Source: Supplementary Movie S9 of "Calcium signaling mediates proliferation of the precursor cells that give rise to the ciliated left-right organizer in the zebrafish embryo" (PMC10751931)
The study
The authors examine dorsal forerunner cells (DFCs), the precursors of Kupffer's vesicle, the ciliated left-right organizer of the zebrafish embryo. They use drugs, fixed staining and live calcium imaging to study how these cells develop during epiboly.

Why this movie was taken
It is part of the live imaging in which individual DFCs are tracked over time. No drug treatment is mentioned. The embryo is Tg(act2b:GCaMP6f); Tg(sox17:EGFP-caax): all cells express the calcium sensor GCaMP6f (brighter when calcium rises), and DFC membranes are outlined by EGFP. Both appear in one cyan-hot intensity scale (black/blue low, cyan to white high; calibration bar 417 to 16115). Single panel, a single confocal focal plane within the DFC cluster. The arrow follows the tracked cell and an asterisk is also used as an author mark. Clock in min:s, 00:00 to 20:00; 41 frames, so about 30 s apart if evenly spaced. Scale bar 20 µm. The exact epiboly stage is not stated for this movie.

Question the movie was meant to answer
How do calcium signal, shape, position and behaviour of the tracked DFC change, if at all, over 20 minutes?

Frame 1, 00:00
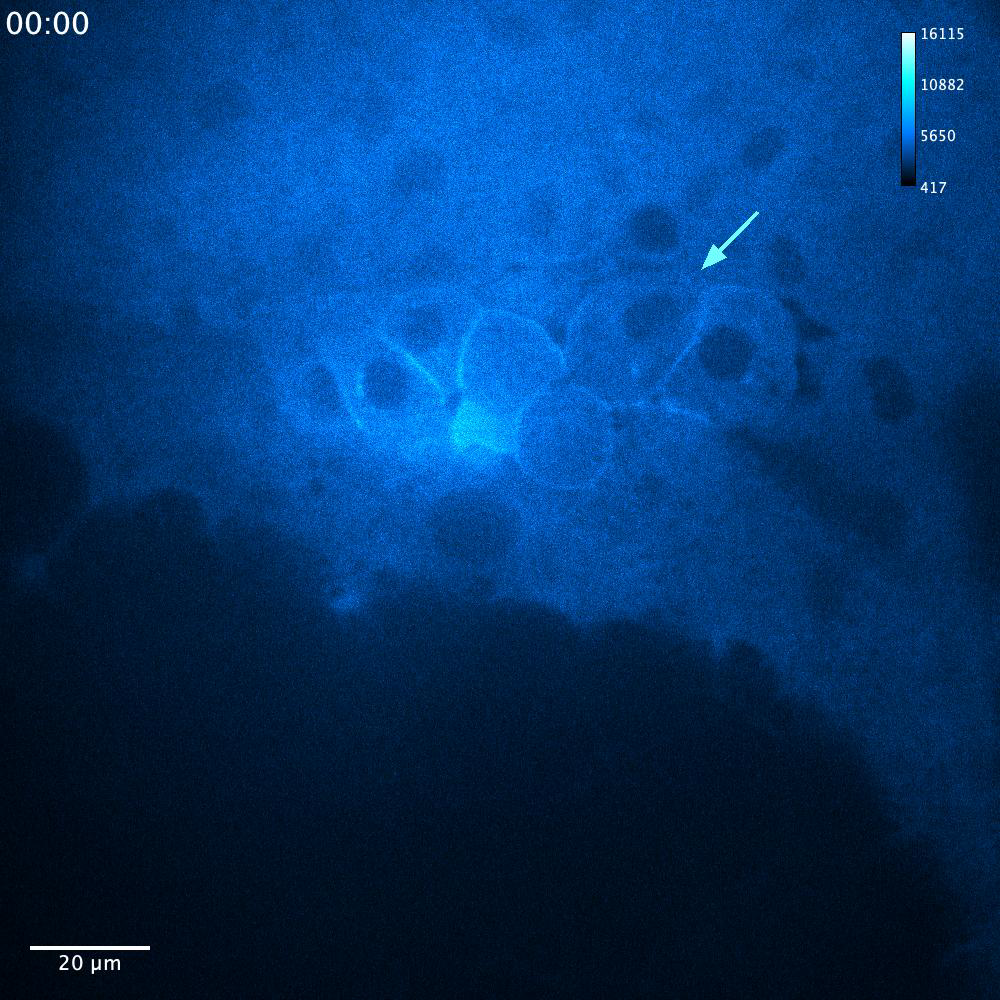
Dorsal forerunner cells travel as a cluster just ahead of the dorsal blastoderm margin during epiboly, between the enveloping layer and the yolk syncytial layer. In other work they later assemble into Kupffer's vesicle, whose cilia drive the flow that sets left-right asymmetry, so their number, cohesion and division matter. Calcium can rise in them through release from stores or entry across the membrane, and can influence contractility, adhesion and cell-cycle progression. This movie asks whether one cell's calcium changes along with its shape, position or behaviour.

The cluster is now cohesive, with EGFP-caax outlining closely apposed cells about 15 µm across. Most have moderate cytosolic signal around a darker nucleus, from which GCaMP6f is largely excluded; the arrowed cell, apparently the one with a large pale nucleus, is in this resting state. One small, angular cell wedged between neighbours is much brighter throughout, consistent with high calcium, although tight membrane packing could add EGFP signal. Its two rounded neighbours show no nuclear shadow; they may be in mitosis, with the nuclear envelope open, or the focal plane may miss their nuclei. The dark region beyond the cluster is probably yolk, so vegetal probably lies that way.

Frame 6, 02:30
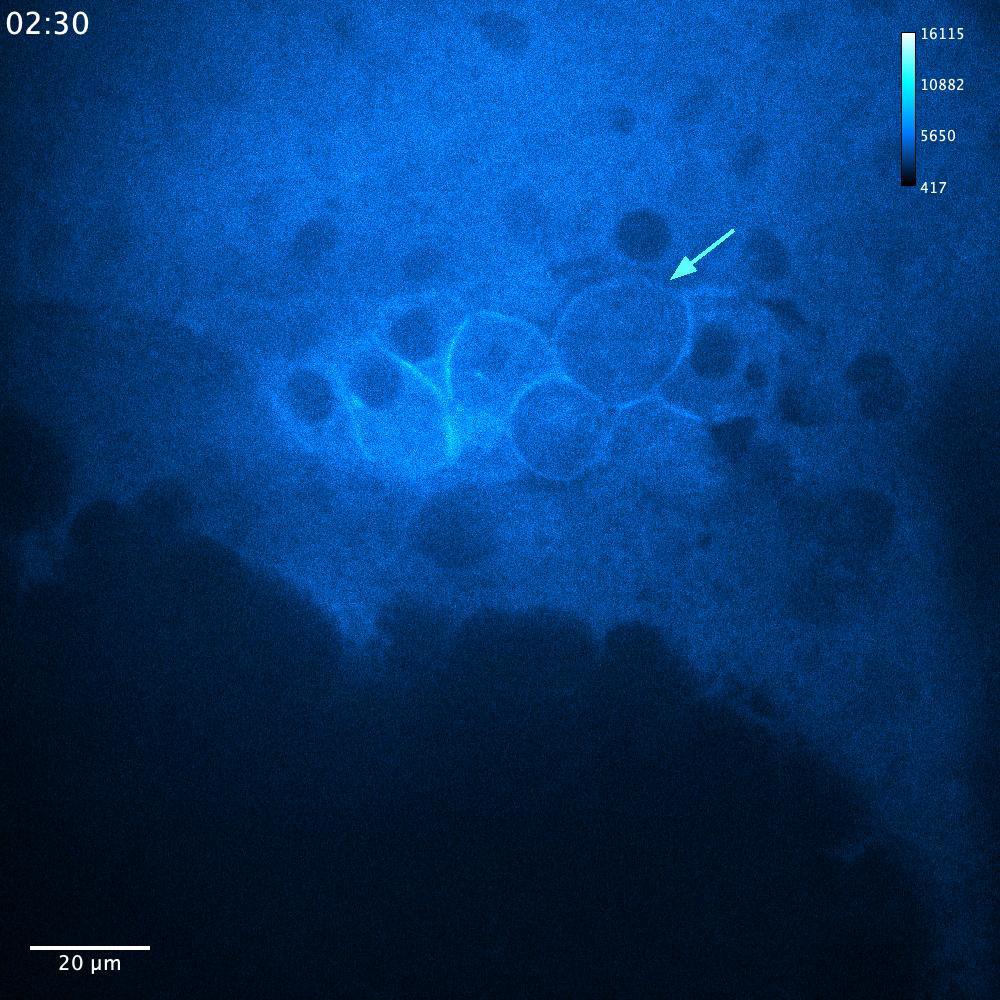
The tracked DFC raises calcium in its nucleus, then rounds up for mitosis. Its nuclear shadow, about 0.82 of the cytosolic signal at the start, fades at 00:30 and is level with the cytosol by about 01:00; at 01:30, the frame the authors mark with an asterisk, the same nuclear territory is about 10% brighter than the cytosol, and by 02:30 the difference is gone. GCaMP6f simply leaking in as the envelope opens would stop at equality, so the overshoot suggests a nuclear calcium flux, although organelles crowded out of the nuclear region could add to it. The neighbour's nucleus stays dark, so focus does not explain it. Cytosolic signal barely changes, so the rise is local. A signal still confined at 01:30 suggests the envelope opens fully only after that.

The cell changes from an angular outline to a sphere about 22 µm across by 02:30, staying in contact with the cluster. In other cells, Cdk1 drives envelope breakdown and rounding, through cortical actomyosin tension and osmotic pressure. In sea urchin eggs calcium transients also occur at mitosis (PMC3681939), but order alone does not show that this flux triggers entry.

The bright wedged cell dims sharply by 00:30, fitting the tail of a brief calcium transient. One rounded neighbour gains a faint nuclear shadow; the other is slightly brighter at its centre.

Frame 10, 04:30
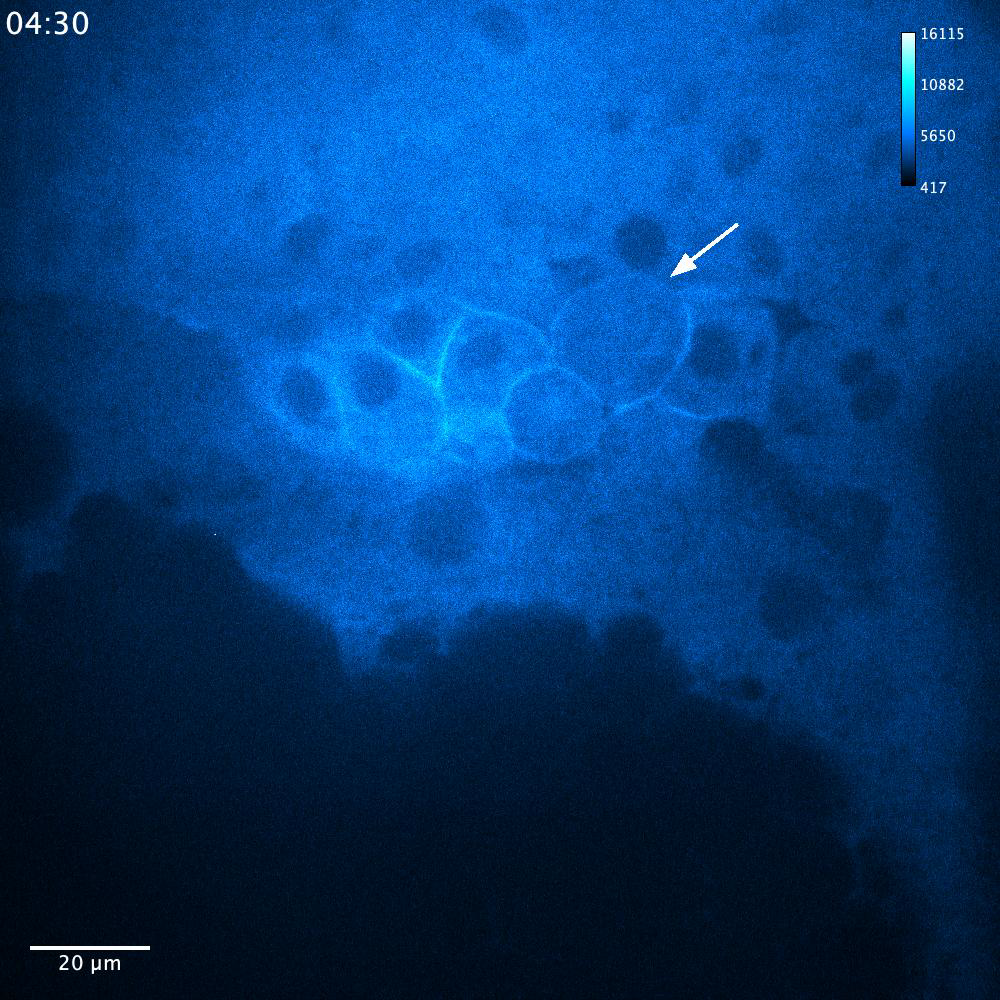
The tracked DFC holds its rounded mitotic state, about 3.5 minutes after its nuclear shadow vanished and 3 minutes after its nuclear calcium peak. It stays about 22 µm across, with no nuclear shadow, elongation or furrow, so it has not visibly begun dividing. It is probably assembling its spindle and aligning chromosomes, which are unlabelled here. Its GCaMP6f signal is again low and even, so the nuclear rise was brief and no sustained calcium rise follows it. It keeps its contacts with DFC neighbours, so rounding has not detached it from the cluster.

Of the two rounded neighbours, one now has a distinct nucleus that darkens gradually and lies off-centre, while the other keeps a slightly brighter centre and shows no nucleus. Daughters of one division usually rebuild nuclei together, so they are probably not recent sisters, although focal drift could hide the second nucleus. The wedged cell stays moderately bright without another surge.

Far from the cluster, beyond the yolk syncytial territory, a sharply bounded signal appears at 04:00 and is gone by 04:30. This is probably a brief calcium transient in an enveloping-layer cell.

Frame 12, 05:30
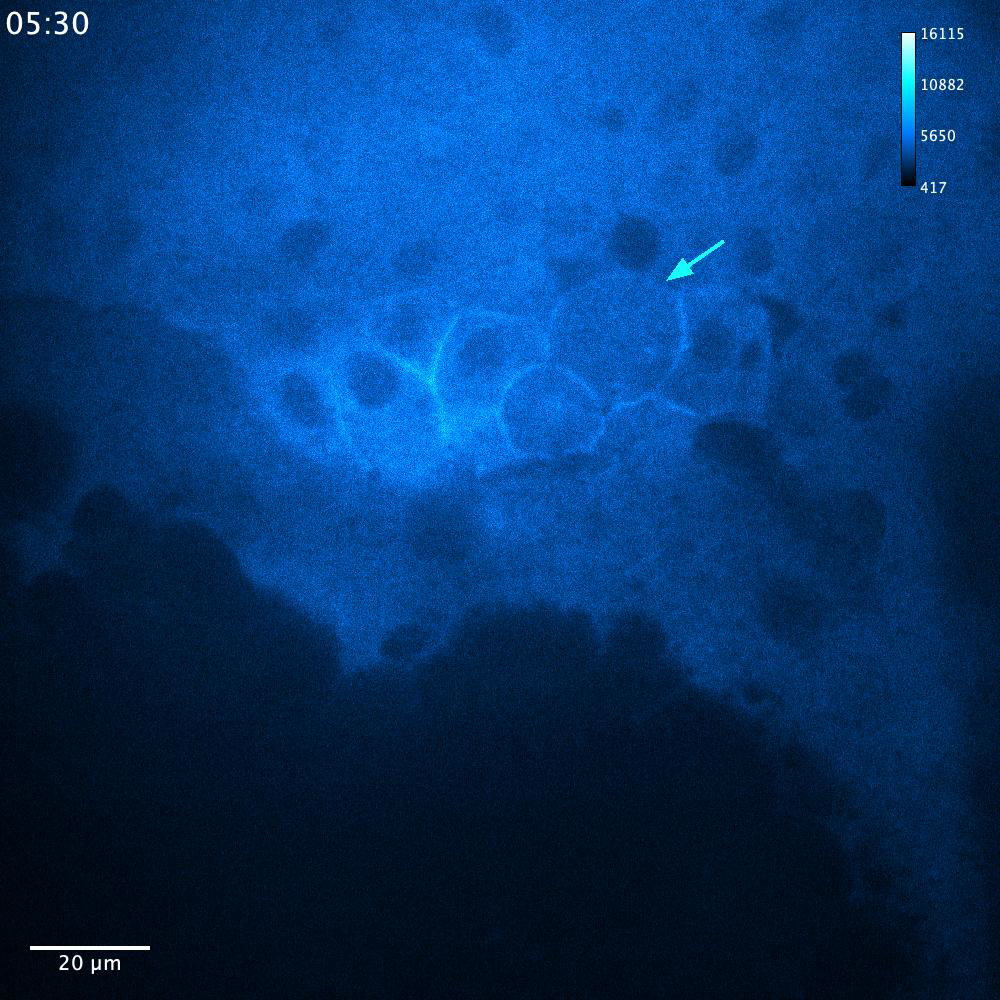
The small wedged DFC fires a second brief calcium transient. Its GCaMP6f signal jumps at 05:00 and has nearly returned to its 04:30 level by 05:30, so most of the rise and fall fits within about a minute. The fast change fills the cell, including a rounded part just vegetal to the wedge, and stops at its borders, which membrane EGFP packing cannot explain. A slight focal shift may exaggerate the fall. Coming about five minutes after the first bright episode, this suggests repeated pulses, probably of store release or calcium entry followed by pump-driven clearance. Adjacent DFCs show no comparable flash, so there is no visible intercellular wave.

The tracked DFC, beside a different set of neighbours, stays rounded at about 22 µm and dim, without a nucleus, clear elongation or furrow. About 4.5 minutes after its nuclear shadow vanished, it is probably still before anaphase. Calcium activity in the cluster is thus cell-specific, and at this sampling the pulse is not accompanied by any visible response in the mitotic cell.

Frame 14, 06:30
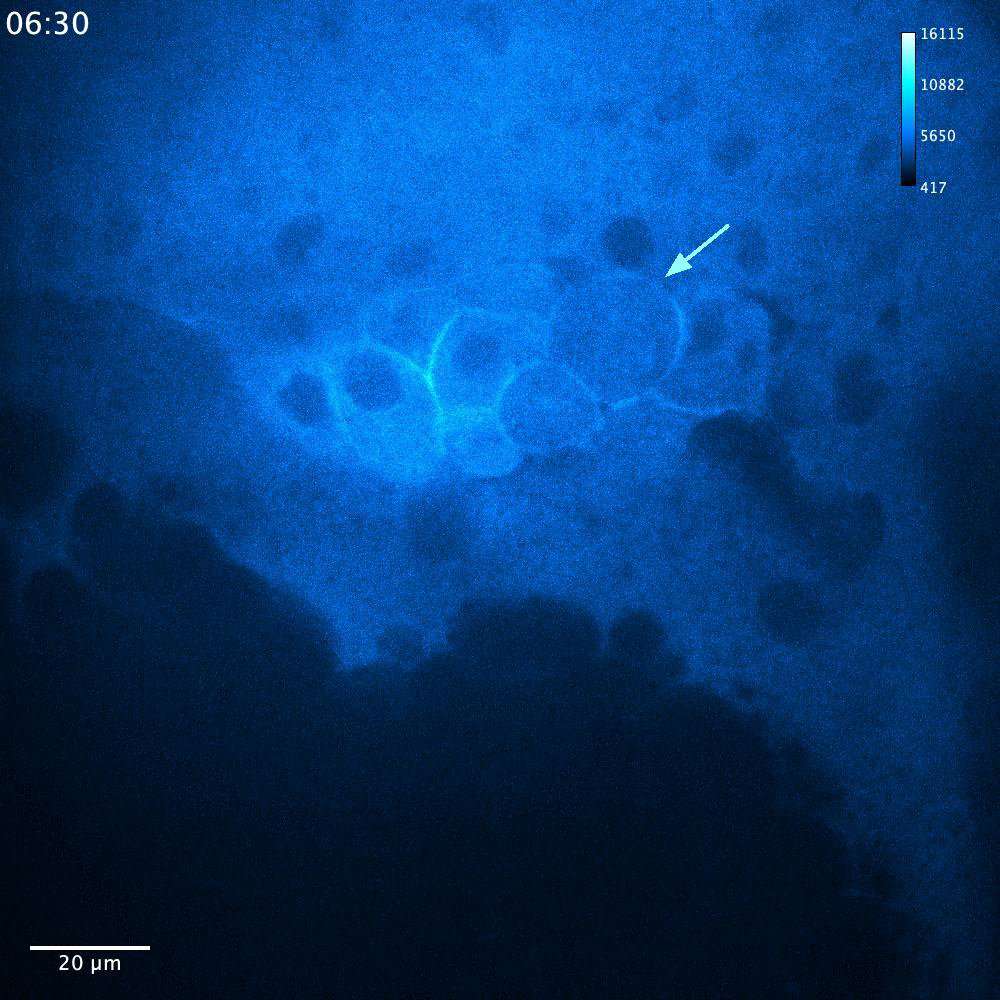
The small wedged DFC returns to a quiet state after its pulse, and its rounded vegetal part comes back into view. A smooth outline about 12 µm wide is seen from 06:00, where only a dim gap lay at 05:30, which by itself would look like a bleb or a broad actin-driven protrusion. But calcium signal already filled this same territory at 05:00, so the body was there before and was probably lost from the plane at 05:30; nearby nuclei sharpen and widen as it returns. In the authors' parallel recording of this embryo at another focal plane (Movie S8), a cell in this position flashes at 05:00 too and keeps its shape, so the outline is probably part of the pulsing cell cut by the plane. There is no evidence here that calcium drives a protrusion. The cell fires no further surge.

The tracked DFC stays rounded at about 22 µm and dim, without a nucleus or furrow, some 5.5 minutes after its nuclear shadow vanished. It is probably still before anaphase, and no further calcium rise is visible.

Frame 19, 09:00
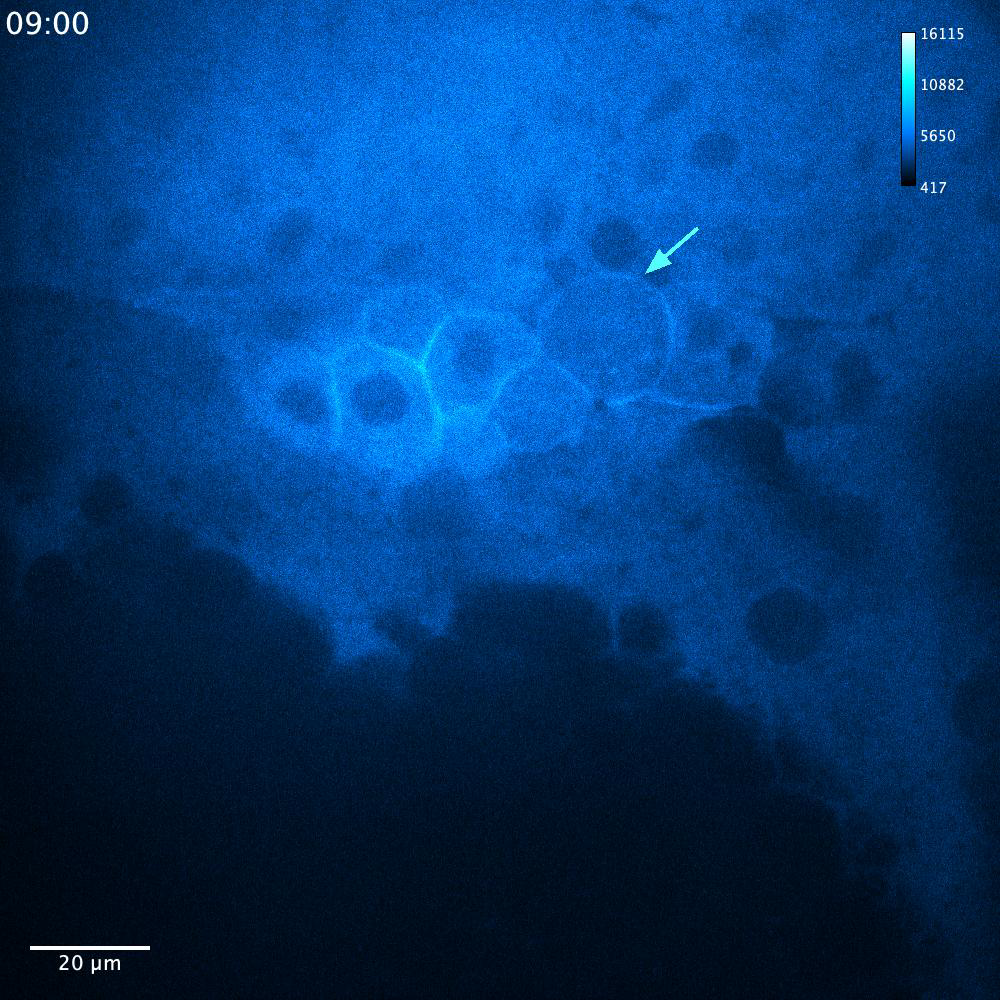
The small wedged DFC fires a third calcium transient. Its GCaMP6f signal rises at 08:30 and falls back by 09:00, again within about a minute, while adjacent DFCs show no matching flash. With earlier bright episodes at 00:00 and 05:00, the cell is pulsing repeatedly but irregularly, probably as calcium is released or enters and is then pumped away. The rise extends from the wedge into the rounded vegetal part without an obvious border, supporting the idea that both belong to one cell. That outline is sharp to 07:30 and softer at 08:00, before the pulse, but the plane shifts too, so no shape change can be tied to the calcium.

The tracked DFC remains about 22 µm across, dim and without a nucleus, elongation or furrow, about 8 minutes after its nuclear shadow vanished. It is probably still in prometaphase or metaphase, perhaps held by the spindle checkpoint until its chromosomes attach. Since its brief nuclear rise, it has kept this shape without another detectable surge.

Near the yolk, far from the cluster, another sharply bounded signal appears at 07:00 and is gone by 07:30, probably a second brief transient in an enveloping-layer cell.

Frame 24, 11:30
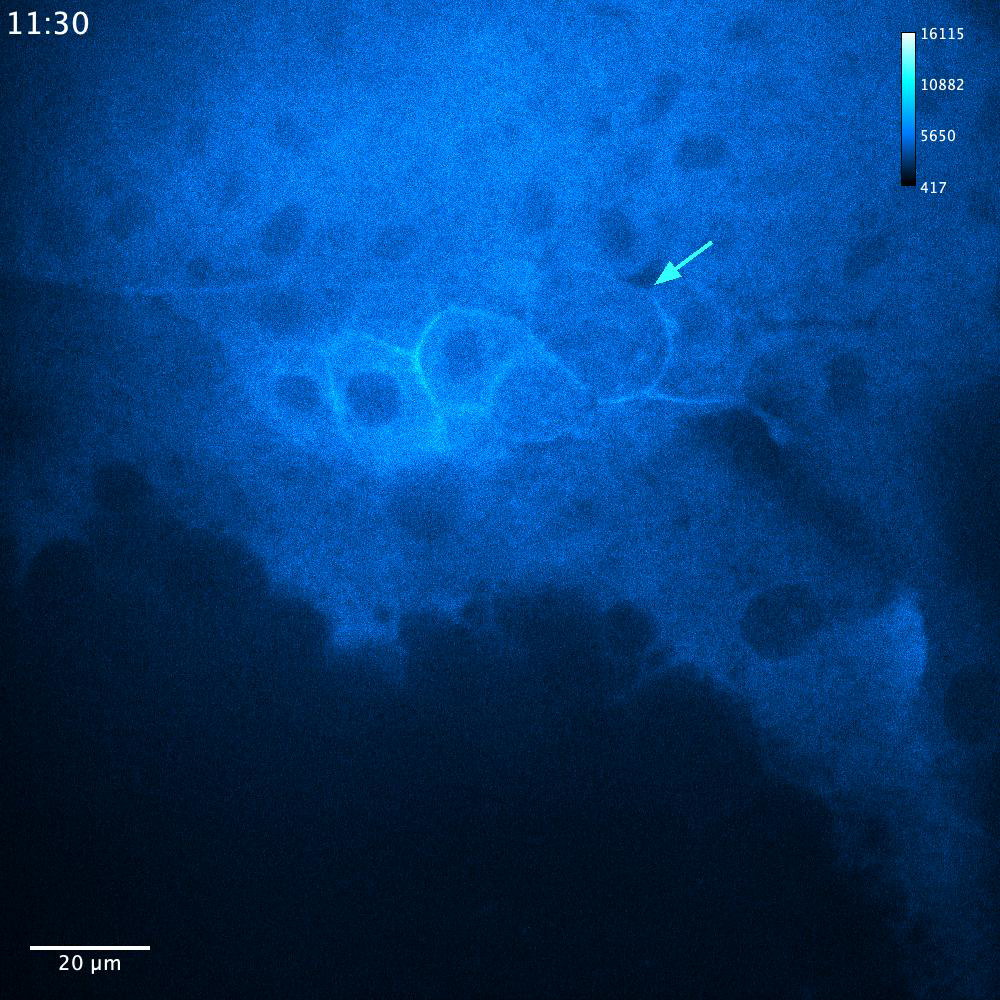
The tracked DFC remains in mitosis about 10.5 minutes after its nuclear shadow vanished, with no nucleus or furrow and no calcium rise since the early nuclear one. It is still rounded and about 21-22 µm across at 10:30. By 11:30 its animal border has faded and its vegetal side tapers toward the neighbouring membranes, which could be early shape change before anaphase. A small outlined cell and a dark inclusion in other DFCs fade too, so a focal shift is at least as likely.

A DFC on the far side of the tracked cell appears to send a thin process beyond its vegetal edge, visible by 10:30 with a swollen tip and lasting to 11:30. In other work DFCs often form bleb-like and filopodium-like protrusions at the cluster boundary (PMC4958335). The rounded part of the wedged cell looks sharp again at 10:00-10:30, then fades without a calcium surge, as expected if focus controls its visibility.

Vegetal to the cluster, signal rises abruptly at 11:30 beside a large nucleus. One sharp edge suggests a calcium transient confined to an enveloping-layer cell, and the parallel focal plane (Movie S8) shows a whole bounded cell with its own nucleus flashing at this moment nearby, so the yolk syncytial layer is unlikely.

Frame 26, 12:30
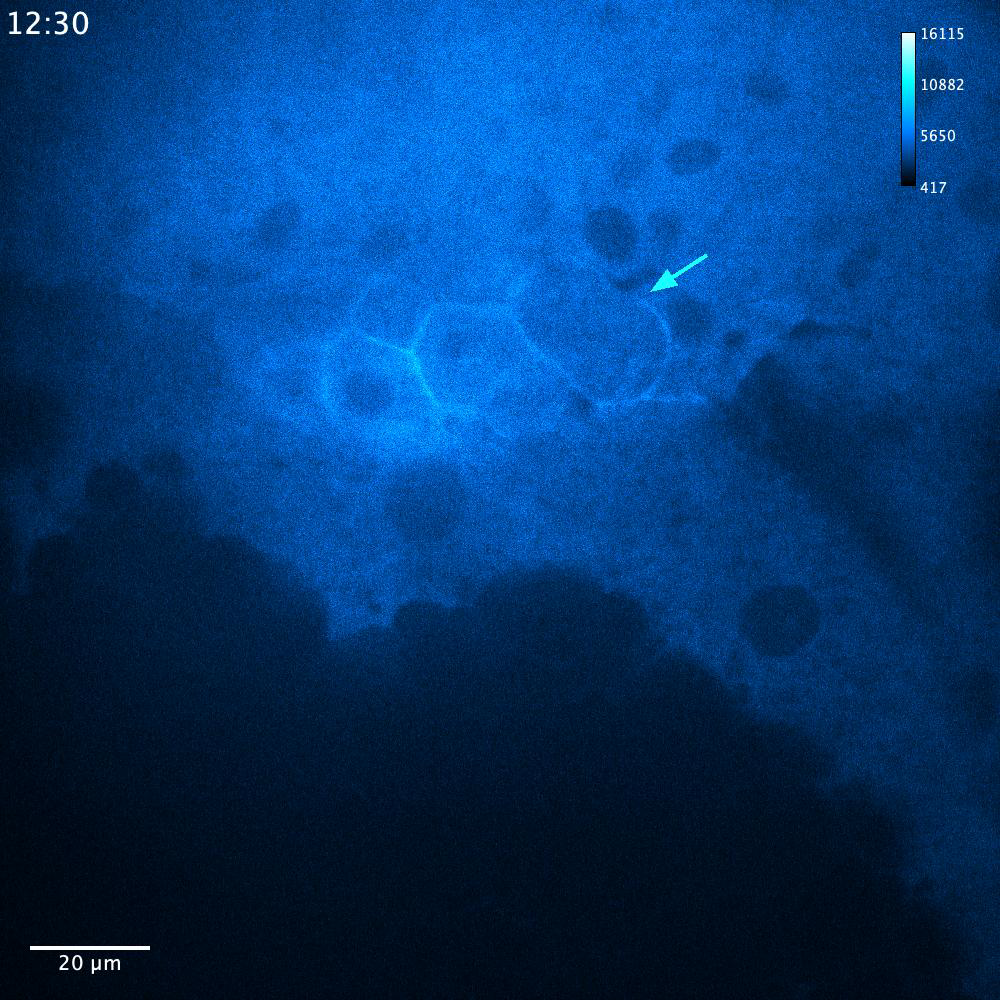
The calcium rise in the vegetal territory was a brief event: it is gone by 12:00, so it lasted under a minute at this sampling, and no matching surge appears in any DFC. The roughly 13 µm nucleus beside it persists in cytoplasm that scallops around the yolk globules, which suggests a yolk syncytial nucleus. The flash's sharp edge still fits a single overlying enveloping-layer cell better, since a syncytium has no lateral membranes to confine calcium.

The tracked DFC remains dim and mitotic about 11.5 minutes after its nuclear shadow vanished, with neither nucleus nor furrow. Its outline now tapers vegetally against a straight neighbour border, so it is less spherical than before. This might precede anaphase, but the plane probably shifts by 12:30: the small outlined DFC disappears, neighbouring DFC nuclei fade and a nucleus beside the tracked cell sharpens. The swollen-tipped process, still present at 12:00, vanishes too, so retraction cannot be claimed. The wedged cell shows no new pulse.

